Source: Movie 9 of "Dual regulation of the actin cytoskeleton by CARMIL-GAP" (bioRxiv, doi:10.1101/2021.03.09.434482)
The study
CARMIL-GAP is a scaffold protein with a domain that binds the actin regulator Capping Protein (CPI domain) and a GAP domain acting on the small GTPase Rac1a. The authors made knockout cells in strain AX3, put back normal or mutant versions, and tested actin-dependent behaviours, including what cells do after starvation.

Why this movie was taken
It is one of a set of streaming assays, which follow the chemotactic aggregation of starved amoebae, comparing wild type, knockout line M1 and M1 expressing different GFP-tagged versions. Here M1 cells express GFP-CARMIL-GAP with arginine 737 changed to alanine, intended to block GAP activity. Single greyscale panel at low magnification; the imaging mode is not stated, and brightness should not be assumed to report GFP. The printed clock runs from 00:00 to 16:59, taken as hours:minutes because the caption says 17 h. The caption gives 10 min between images, but 351 frames over this time means about 2.9 min. No scale bar in the frames.

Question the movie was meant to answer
How are the starved cells of this strain distributed over 17 h, and does that change, when and in what form?

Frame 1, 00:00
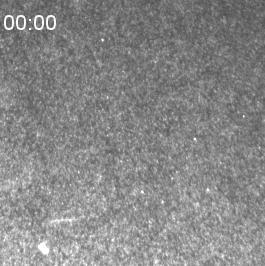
Starved Dictyostelium amoebae stop dividing and turn from solitary feeders into a cooperative population. In wild type, known from other work, cells over several hours switch on the cAMP receptor cAR1, adenylyl cyclase and adhesion proteins. Some cells then release cAMP in pulses, and neighbours detect it, move up the gradient and relay it by secreting more, while phosphodiesterase clears it between pulses. Because cells also release cAMP toward their rear, followers line up head to tail in streams that converge on mounds.

Moving this way requires Rac-driven actin assembly at the leading edge. CARMIL-GAP should tune it twice: by restraining Capping Protein through its CPI domain, and by switching off Rac1a through its GAP domain. These knockout cells carry only the R737A version, which should keep the first activity and lose the second, so the movie asks whether aggregation needs Rac1a inactivation by this protein.

At 00:00 the population is still unaggregated: a fine, nearly uniform grain covers the field, probably a dense lawn of single amoebae, with no streams, territories or mounds. The few bright specks and the short line are isolated, so I would not read them as early aggregates. A uniform lawn cannot yet show whether signalling has begun.

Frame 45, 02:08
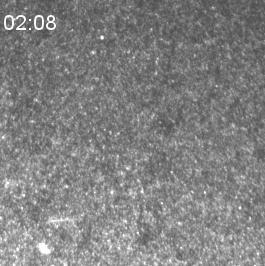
The amoebae stay dispersed, but they are probably already signalling to one another. Through the first two hours the lawn brightens and dims by 1–2%, too faintly to catch in single frames, in broad fronts that cross it in sequence about every 8 min at first and 9 min by 02:08. In other work such optical-density waves arise because amoebae change shape in step with passing cAMP waves (PMC4938087), so these cells probably receive and relay cAMP. The movie shows the shape rhythm, not cAMP itself. With one image every 2.9 min, a faster true rhythm, near 4.5 min, could look the same.

The lawn also grows steadily less even: its grain coarsens and small bright points become more numerous, probably as cells round up or touch in small, loose groups. A few faint darker patches, near the centre and below it, persist, so cells may be thinning out there. These stay put, unlike the travelling fronts.

No streams or territories have formed, but the matched wild type is also an even lawn at this time, so this is not yet a defect. The short line and large bright spot have stayed fixed.

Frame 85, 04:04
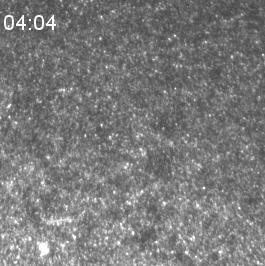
The amoebae slowly redistribute into a patchier lawn while the waves of activity keep passing, yet they do not begin to stream. The brightness rhythm is at its strongest, just under 2%, and its fronts still cross the field as broad, nearly parallel bands, with the apparent interval lengthening from about 9 to 10 min. Cells over the whole field therefore probably still respond together to relayed cAMP.

The coarse unevenness of the lawn nearly doubles from the start to four hours: brighter clusters a few grains across are separated by darker gaps, and the thin areas near the centre and below it deepen in place. Cells probably crawl, touch and stick, making loose groups; rounding of cells could add to the brightness. The clusters share no common direction, so the passing waves are not visibly driving cells toward a centre.

A faint oblique extension appears at one end of the short line by 03:06 and persists. Cells may be collecting along a scratch or fibre; with its main part fixed, it is not a convincing stream.

The matched wild type is still an unstreamed lawn at four hours, so this does not yet show a defect from R737A.

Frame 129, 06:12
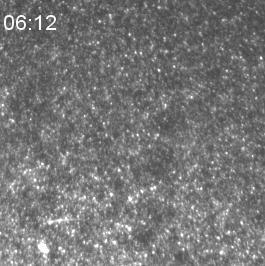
The amoebae are still a lawn at six hours, though waves of activity have been crossing it throughout and their loose groups now last. The apparent interval between waves has lengthened to about 11 min, and the fronts are becoming less straight. Signal relay thus probably continues without the gathering it normally directs.

About half of the bright points are still in place an hour later, well above the chance level of roughly one in eight. A small cluster near the left edge, another above the short line and an oblique row of points below the centre are examples, and a compact bright clump is emerging beside the lower thin patch. Cells there are probably sticking together, or gathering on uneven ground, faster than they leave. None of these groups visibly draws in cells from around it, and the thin patches have not spread into cleared territories.

The oblique extension of the short line faded by about 05:08, and no stream grew from it.

The matched wild type by now has cells converging along radial streams on a centre, so these cells are behind, at least in that comparison.

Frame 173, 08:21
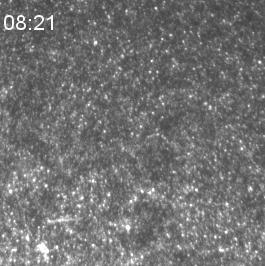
The amoebae line up locally but do not stream, even though their activity rhythm continues. At the upper edge of the central thin patch a scattered row of points tightens into a fine, gently arched line, clear by about 07:46 and still there at 08:21, with a fainter oblique line to its left by the end. Cells could be lining up end to end, as chemotaxing cells do, but cells gathering along the edge of a gap, or a fold in the substrate, would look similar. Neither line thickens or leads to a mound.

The oblique row of points below the centre now looks like part of a rim around the lower thin patch, with a compact bright clump beside it. Cells are probably leaving that patch and collecting at its border.

The waves crossing the lawn now break up near the centre instead of passing as parallel fronts, and their apparent interval reaches about 14 min. Cells there are probably falling out of step with their neighbours.

The matched wild type has thick streams and cleared ground by this time, and knockout cells carrying normal CARMIL-GAP also stream, while the uncomplemented knockout is still an even lawn. The R737A cells therefore resemble the knockout in not streaming.

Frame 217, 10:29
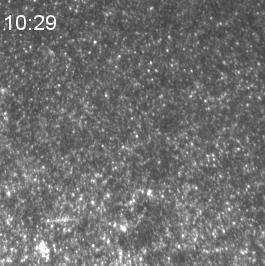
The amoebae have not carried their local alignment forward: after ten hours they are still a dispersed lawn. The arched line above the central thin patch loosens into scattered grains from about 09:25. An established stream would normally recruit cells and thicken, because each cell relays cAMP to those behind it.

The rim around the lower thin patch persists, with a few compact bright points, probably small clumps of adhering cells, but neither closes in nor draws in the surrounding lawn. The central thin patch begins to fill again, so cells there are not being pulled outward for good. The coarse patchiness of the lawn has stopped rising since about 08:30.

The activity waves continue, weaker and less orderly, at an apparent interval of about 16 min. Complete loss of cAMP relay is therefore unlikely. Cells may respond to each wave but fail to turn it into lasting movement, perhaps because Rac1a stays active too widely for a clear front and rear; late, disordered signalling is another possibility. Both are guesses.

Knockout cells with normal CARMIL-GAP have already converged on a centre by now, so the failure does not come simply from the parent knockout being beyond rescue.

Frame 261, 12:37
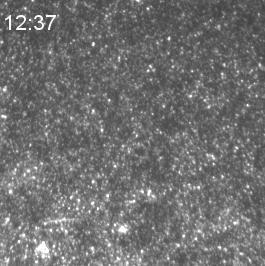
The amoebae remain a dispersed lawn at twelve and a half hours, and their local gatherings persist without becoming aggregation centres. Toward the left edge, a hazy group resolves into a looser cluster of distinct bright points from about 10:49 and is still there at 12:37. Its cells are probably rounding up or sticking into tiny clumps, though a shift in focus could sharpen them too. No stream leads into it, and the surrounding lawn does not clear.

About two thirds of the bright points stay in place for an hour and half for two hours, including a small trio above the centre. These are probably settled clumps or poorly motile cells, but debris is possible.

The central thin patch has partly refilled, while the rim of the lower one and the compact clump beside it stay. Exchange of cells with the surrounding lawn could do this without chemotaxis.

The activity rhythm is still present at an apparent 16–17 min, but in smaller, poorly matched regions. Persistent clumping without recruitment thus fits poor directed movement or loss of long-range order in the signal better than absent relay. Knockout cells carrying the Capping Protein-binding mutant instead already have a centre with cells converging on it, so losing that other activity only delays aggregation.

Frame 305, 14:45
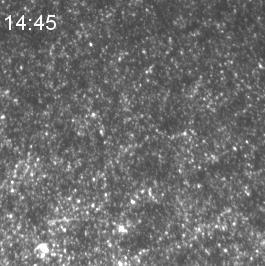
The amoebae are gathering into more distinct patches after nearly fifteen hours, but still without streaming into centres. After a pause of several hours the coarse patchiness of the lawn is rising again, by roughly a tenth since 12:37. A loose group left of the centre becomes clearer from about 14:25, a grainy band lies toward the lower right, and a darker gap deepens above it. Local sticking and slow crawling could produce this without long-range cAMP guidance.

Right of the centre, a thin, bent chain of grains forms along the edge of the upper thin patch from about 12:58 and is still there at 14:45. Having lasted nearly two hours, it is probably a real cell arrangement or substrate edge rather than flicker. It does not lead to a mound, so cells are not evidently recruiting followers.

The group toward the left edge does not compact: by 14:02 its points lie in loose rows around a dimmer middle. The rim above the lower thin patch persists.

The activity rhythm continues at an apparent 16–17 min in disordered regions. The matched knockout is also breaking into small clusters at this time, more strongly than these cells, so the mutant protein has not visibly improved on having none.

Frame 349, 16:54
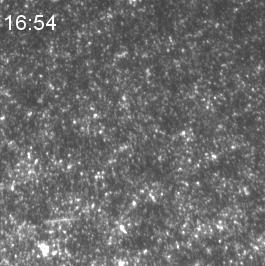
The amoebae end the movie as a patchy lawn: after nearly 17 hours no stream, cleared territory or mound is visible. They are still rearranging, and coarse patchiness grows as fast in these last two hours as at any time since about the sixth. Clusters and bands are separated by wider dark gaps, most plainly toward the lower right.

A short oblique row along the upper left margin of the central thin patch is clear from about 15:20 and persists to 16:54, while the bent chain to its right becomes patchy around a bright clump. The compact clump beside the lower thin patch is elongated from about 15:30, as its cells rearrange or the clump turns, but it draws in no visible followers. The group toward the left edge remains loose.

Weak, disordered activity waves persist at an apparent 17 min. The cells therefore probably can still respond to and relay cAMP, yet they stick, line up and separate only locally.

Wild type, knockout with normal CARMIL-GAP and knockout with the Capping Protein-binding mutant all stream within this time, while the knockout alone forms only small clusters. This pattern supports a need for Rac1a inactivation by CARMIL-GAP in turning signals into aggregation; only cAMP and single-cell tracking could locate the fault.

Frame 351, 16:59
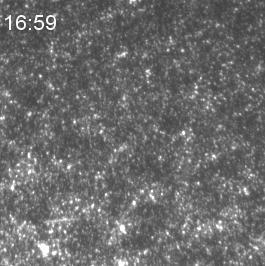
The amoebae do not visibly change their distribution in these last five minutes: the movie ends on a patchy lawn without streams or mounds. The interval is shorter than a typical wild-type cAMP pulse cycle of about six minutes, and only a fraction of the apparent 17 min rhythm of this lawn, so it adds no real test of signalling.

It does bear on motility. In other work amoebae crawl several micrometres a minute, enough to move a few cell lengths here, yet most bright points, including the group toward the left edge, hold their places while the finer grain shifts. The bright points are thus probably settled clumps or slow cells, though debris remains possible.

The compact clump beside the lower thin patch looks a little less elongated and the oblique row by the central patch a little fainter, but such small differences between neighbouring images cannot be read as cells leaving.

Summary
Starved Dictyostelium amoebae normally aggregate by relaying cAMP pulses and crawling up the gradient, with Rac-driven actin building the leading edge. CARMIL-GAP should restrain Capping Protein and switch off Rac1a; R737A is meant to remove only the second activity.

At 00:00 the cells form a nearly uniform lawn. From the first hour, faint waves of brightness (1–2%) cross it, probably cells changing shape in step with relayed cAMP, as in other work (PMC4938087). The apparent interval lengthens from about 8 min to 14 min by 08:21 and 16–17 min from about 10:30, and the initially broad, parallel fronts break into disordered regions. Meanwhile the lawn coarsens into loose clusters and thin areas until about 08:00, probably through crawling, sticking and perhaps rounding. A cell line seen at 07:46–08:21 loosens from about 09:25 without becoming a stream. Patchiness then pauses until about 12:30 and rises again to 16:59, still without streams. Cells thus seem able to signal rhythmically but not to turn this into directed gathering; the movie does not show cAMP or single-cell tracks.

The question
The cells go from nearly uniform (00:00) to loosely clustered (04:04), hold a steady patchiness (about 08:00–12:30), then form more distinct patches (14:45, 16:59). All this is local; no convincing stream, cleared territory or mound appears.

The matched movies make this a defect rather than a slow assay: wild type streams by about 06:00, knockout cells with normal CARMIL-GAP by about 08:00, and those with the Capping Protein-binding mutant by about 12:30. The knockout alone forms only small clusters by 17 h, and R737A cells do no better. The authors report that the mutant protein is expressed above the level that rescues and still reaches the leading edge. The pattern supports a need for GAP activity, with one movie per strain available here. Single cells are not resolved, and loss of GAP activity is not shown by the movie.

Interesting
1. Waves cross the lawn for 17 h, yet no stream forms. The likely fault is after, or in the ordering of, cAMP relay, rather than its absence. Fairly sure of the waves, unsure of the cause. With one image per 2.9 min, a true interval shortening from about 4.5 to 3.5 min would look the same as the apparent lengthening. Test: image a cAMP reporter every 15 s while tracking sparsely labelled cells, and follow active Rac1 in them.

2. Coarsening comes in two phases, before about 08:00 and after about 12:30; the second overlaps the time when the knockout alone breaks into clusters, more strongly. A late, wave-independent adhesion step is possible. Moderately sure of the phases, low confidence in the cause, since rounding or focus contribute. Test: time adhesion-protein expression, and repeat both strains with adhesion blocked.

3. The upper and lower thin patches stay sparse from 04:04 to the end, while the central one partly refills after about 10:00. A compact clump beside the lower patch, emerging at about 05:00–06:00, also lasts without visible followers. Cells may avoid uneven substrate, or move too little to refill it. Fairly sure of the persistence, unsure that the clump is living cells. Test: a viability dye, cell tracking across the patch edges, and fresh, uniform agar.

